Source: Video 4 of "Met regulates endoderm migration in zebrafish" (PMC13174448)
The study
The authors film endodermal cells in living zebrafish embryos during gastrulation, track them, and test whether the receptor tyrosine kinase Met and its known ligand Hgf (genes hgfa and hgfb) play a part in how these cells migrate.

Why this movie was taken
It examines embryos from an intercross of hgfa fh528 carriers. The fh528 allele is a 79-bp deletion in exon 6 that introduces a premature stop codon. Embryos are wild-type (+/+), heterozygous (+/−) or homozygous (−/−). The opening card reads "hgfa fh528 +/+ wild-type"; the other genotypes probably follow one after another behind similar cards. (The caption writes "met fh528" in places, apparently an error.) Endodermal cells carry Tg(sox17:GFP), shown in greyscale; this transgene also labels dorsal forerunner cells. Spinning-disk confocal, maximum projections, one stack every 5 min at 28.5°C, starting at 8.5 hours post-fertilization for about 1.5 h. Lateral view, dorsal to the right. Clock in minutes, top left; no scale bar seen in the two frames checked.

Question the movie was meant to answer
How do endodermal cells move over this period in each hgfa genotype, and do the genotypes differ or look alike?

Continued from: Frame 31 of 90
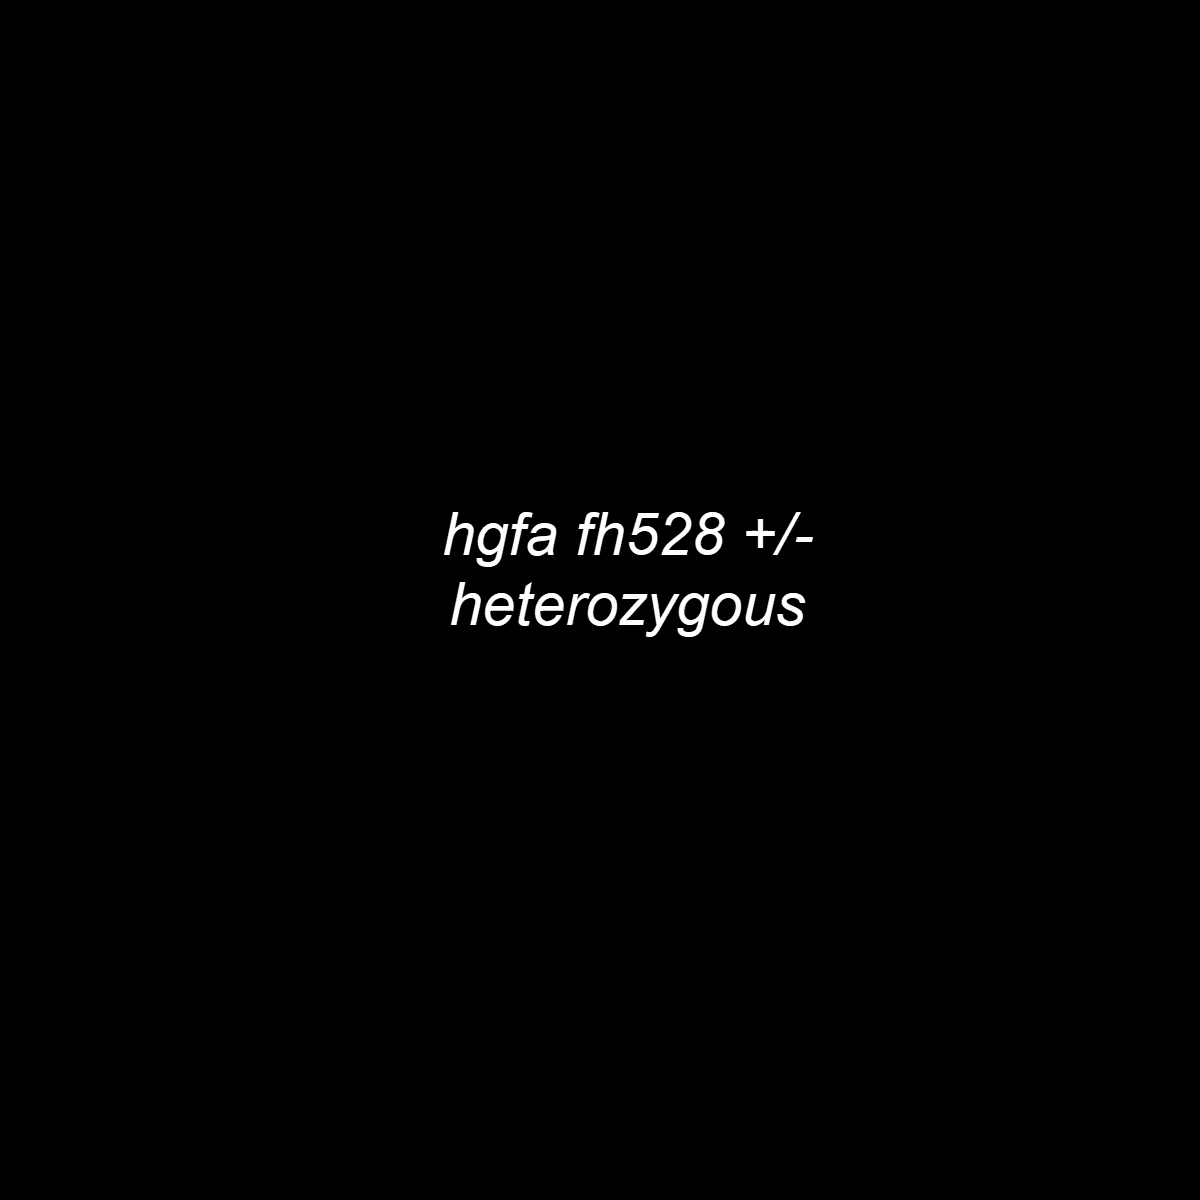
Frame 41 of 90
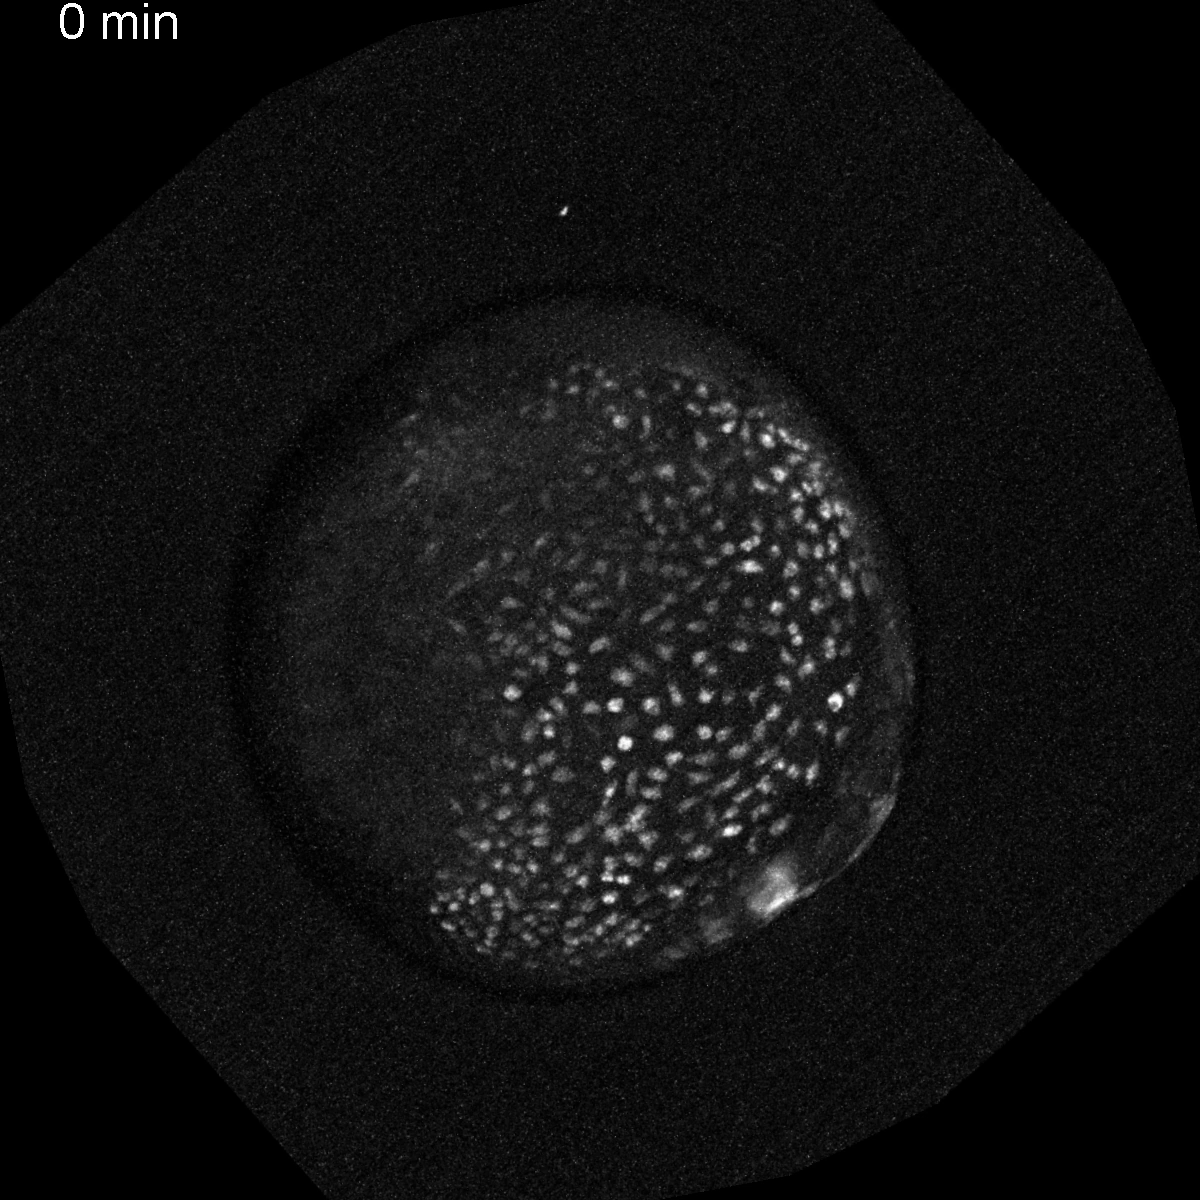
In this heterozygous sibling at 0 min, the endoderm has already internalised and spread over the yolk as hundreds of separate sox17:GFP cells, so one intact hgfa copy is enough for these earlier steps. The arrangement broadly matches the wild-type start: dim, sparser cells on the ventrolateral flank, brighter cells towards dorsal, crowding near the margin, and an empty animal cap. The cells also leave a strip near the dorsal midline largely free, probably where axial mesoderm lies, and the dorsal forerunner cells form a bright cluster at the dorsal margin.

Many posterior-dorsal cells are elongated obliquely towards dorsal and anterior, which suggests that convergence is under way, although shape alone cannot show direction. A few bright, round flank cells and a close pair near the margin are probably dividing or newly divided. Normal starting positions do not test later migration; that depends on whether the ventral edge now retreats as it did in wild type.

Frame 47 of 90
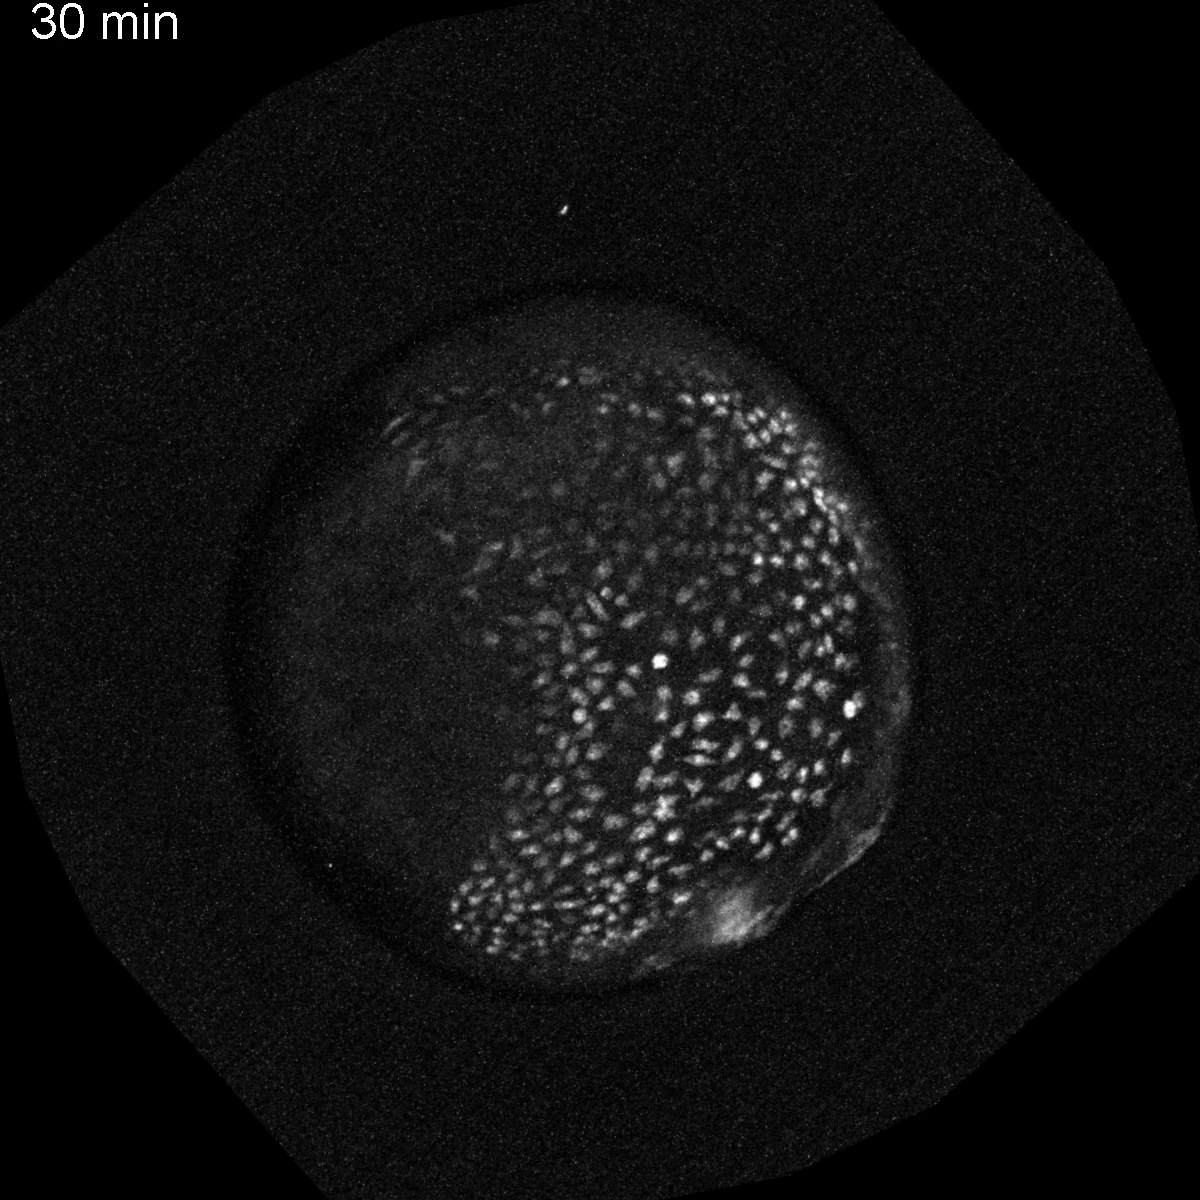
The heterozygous endoderm is also converging dorsally: over 30 min the ventral mid-flank edge retreats while the inner edge beside the midline holds, and the anterior dorsal band tightens. Near the margin, cells still reach far ventrally, and an anterior row extends ventrally, as in wild type. One intact hgfa copy therefore supports the same pattern of movement, though speed needs tracking to compare.

A cell-sparse gap opens within the posterior flank and persists, so neighbours separate rather than move as a sheet. Probably the cells dorsal to it move ahead of those behind.

Proliferation continues: several rounded, bright cells become close pairs within about 5–10 min, and another has just rounded up in the flank. One bright cell beside the midline stays bright throughout without visibly splitting, so brightness alone does not mean mitosis.

The forerunner cluster shifts vegetally and becomes more diffuse, as expected if the margin carries it along in epiboly.

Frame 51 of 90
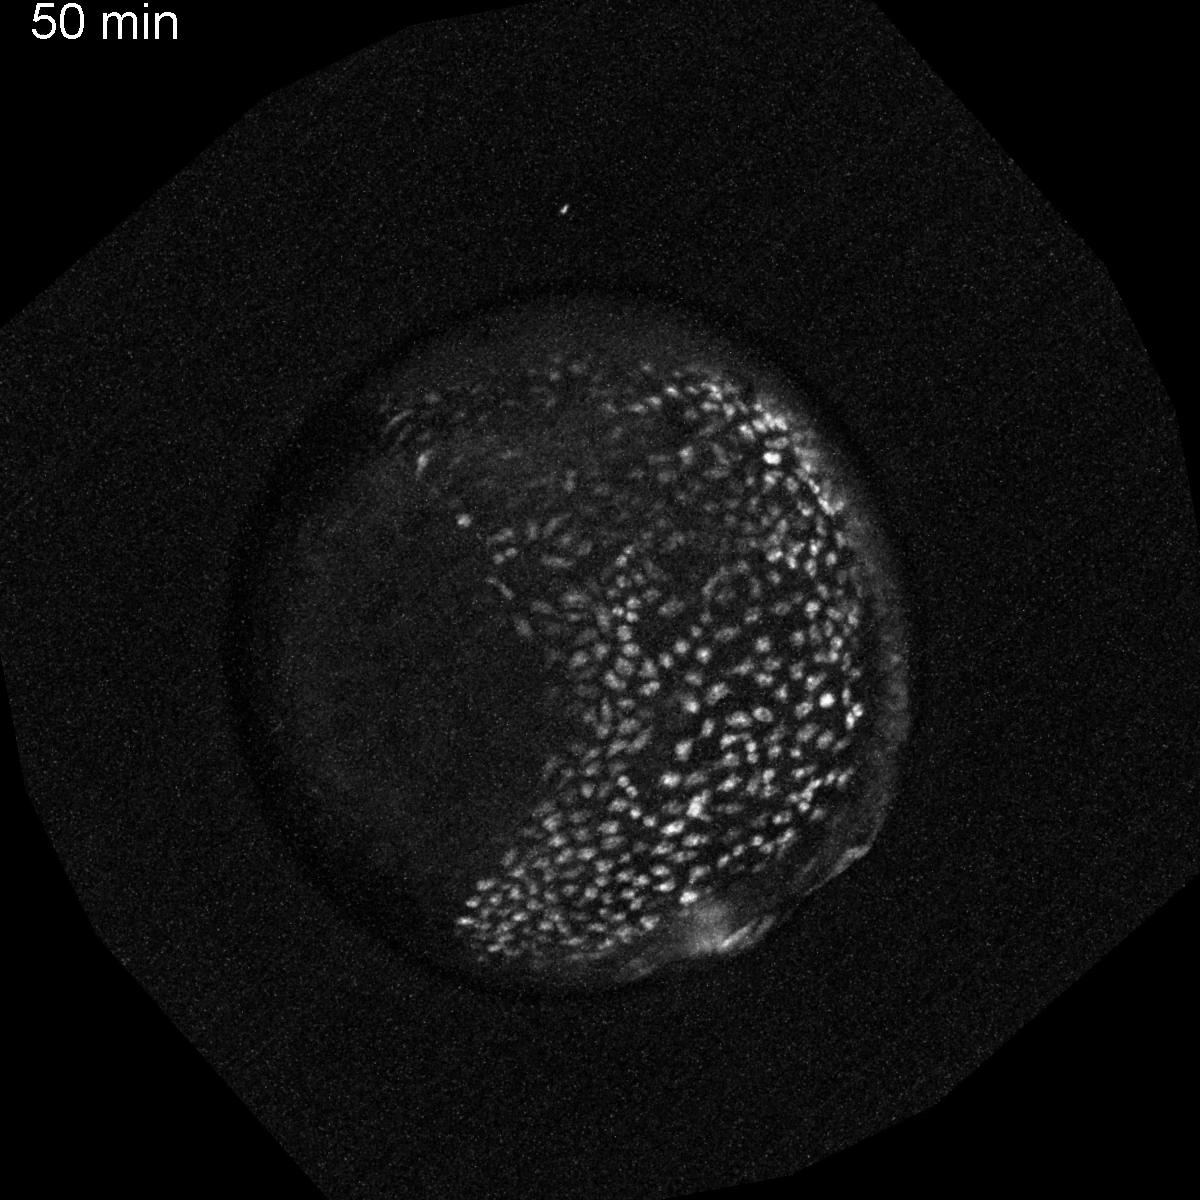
The heterozygous endoderm keeps narrowing towards dorsal, and its trailing cells are now catching up with those ahead: the trailing ones move at about 2 µm/min, those nearer the midline more slowly. The ventral mid-flank edge retreats at a similar pace over these 20 min, assuming a 0.7 mm embryo. That matches the pace wild type reached only later and exceeds its pace at this clock time, probably because this embryo started further converged. Halving the intact hgfa dose therefore causes no obvious slowing here. The inner edge holds while the cells between pack more closely. The posterior-flank gap shrinks, so the separation I described was temporary, as expected when individual cells differ in speed but share a direction.

Convergence is still uneven: cells near the margin move dorsally at only about 0.3–1 µm/min and scarcely change their ventral reach, so the flank edge becomes more concave.

The rounded flank cell divides within 5 min, and its daughters move apart over the next 5 min, so they do not stay joined as a unit. Other close pairs appear in the posterior flank. The persistently bright cell beside the midline dims, but the crowded edge leaves unclear whether it divided. The forerunner cluster slips further vegetally and dims.

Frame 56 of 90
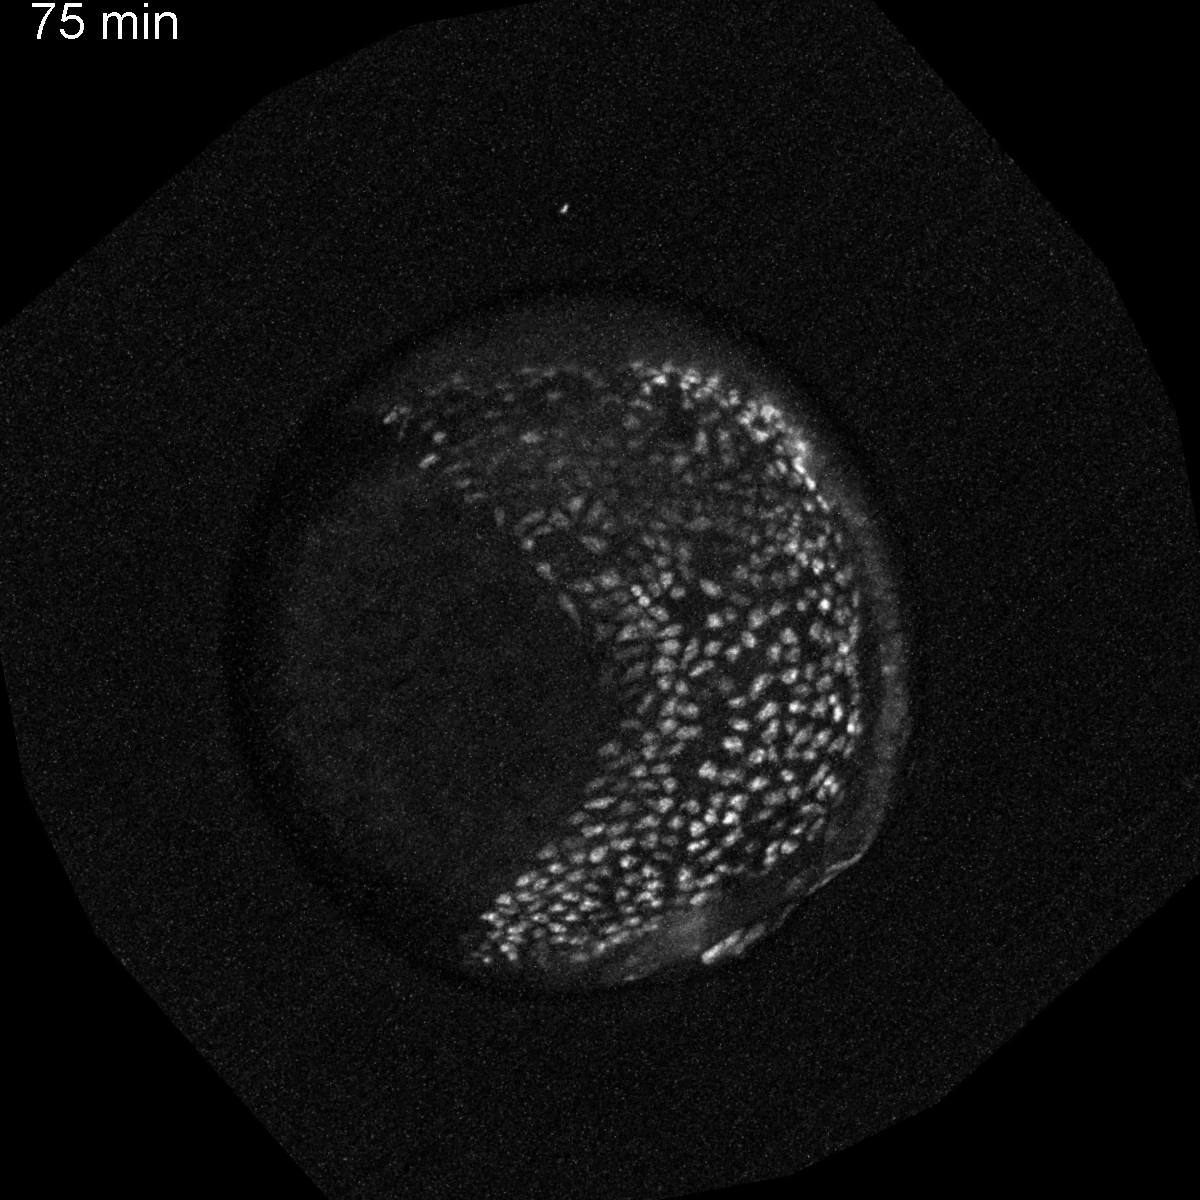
The heterozygous endoderm keeps converging, compressed between a ventral edge that retreats dorsally and an inner edge that still holds beside the midline. Over these 25 min the mid-flank edge moves at roughly 2 µm/min, assuming a 0.7 mm embryo. That is close to its earlier pace and to wild type, so one intact hgfa copy still seems sufficient. Cells near the margin now retreat slightly but still lag.

Many trailing mid-flank cells point dorsally, while some at the anterior-ventral edge stretch along it, probably because they have neighbours on only one side. The cells close ranks but remain separate, with small gaps among them.

Division continues during migration: a posterior-flank cell rounds and brightens by 60 min, becomes a pair at 65 min, and its daughters separate by 70 min. Another rounded mid-flank cell at 70 min is a close pair at 75 min. The forerunner signal fades further at the margin, as expected if epiboly carries these cells vegetally out of view.

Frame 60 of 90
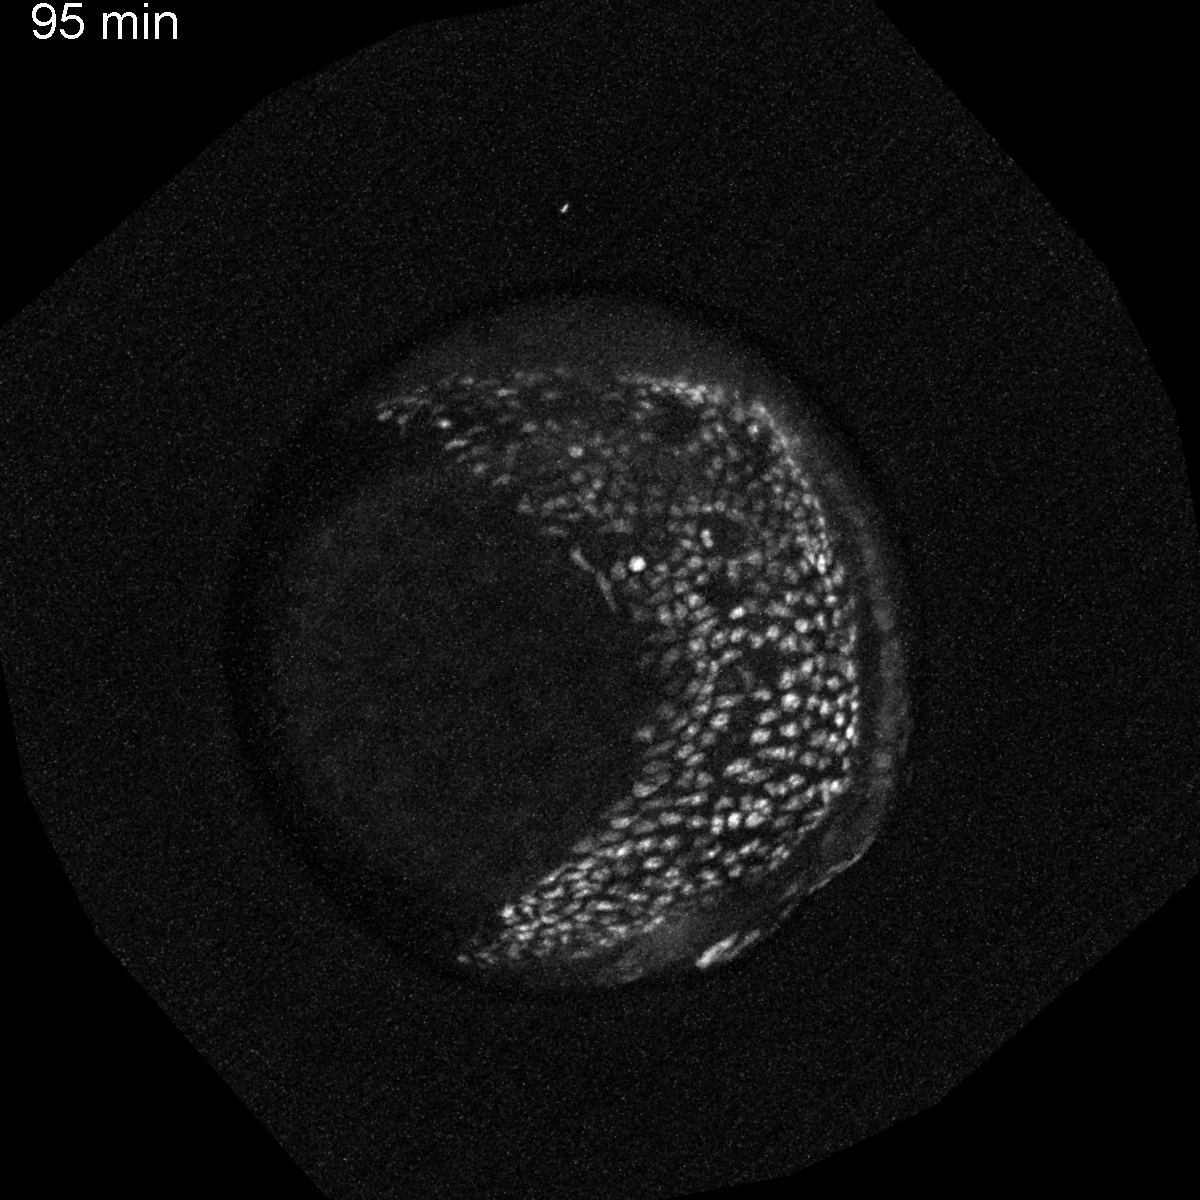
By 95 min, the same point at which the wild-type film ended, the heterozygous endoderm has kept narrowing: its mid-flank ventral edge retreats at about 2 µm/min (same 0.7 mm assumption), while the inner edge beside the midline holds. Along the midline, anterior cells drift anteriorly while those near the margin drift vegetally, so the band also lengthens. One intact hgfa copy therefore gives no obvious deficit, although one embryo cannot exclude a small one.

Cells now differ by region. Many mid-flank cells are compact and closely packed around a few small gaps. Posterior cells lengthen and align obliquely toward dorsal and anterior, forming roughly parallel files; shared guidance or axis extension could orient them. At the anterior-ventral edge, two thin cells stretch along the boundary and lag behind the packed cells.

Proliferation continues: one anterior-flank cell brightens by 85 min and a second by 90 min, when both are round and well apart; each appears as a close pair at 95 min. Another flank cell becomes very bright and round only at 95 min, probably entering mitosis. A bright streak persists at the dorsal margin, probably remaining forerunner cells, so their fading has slowed.

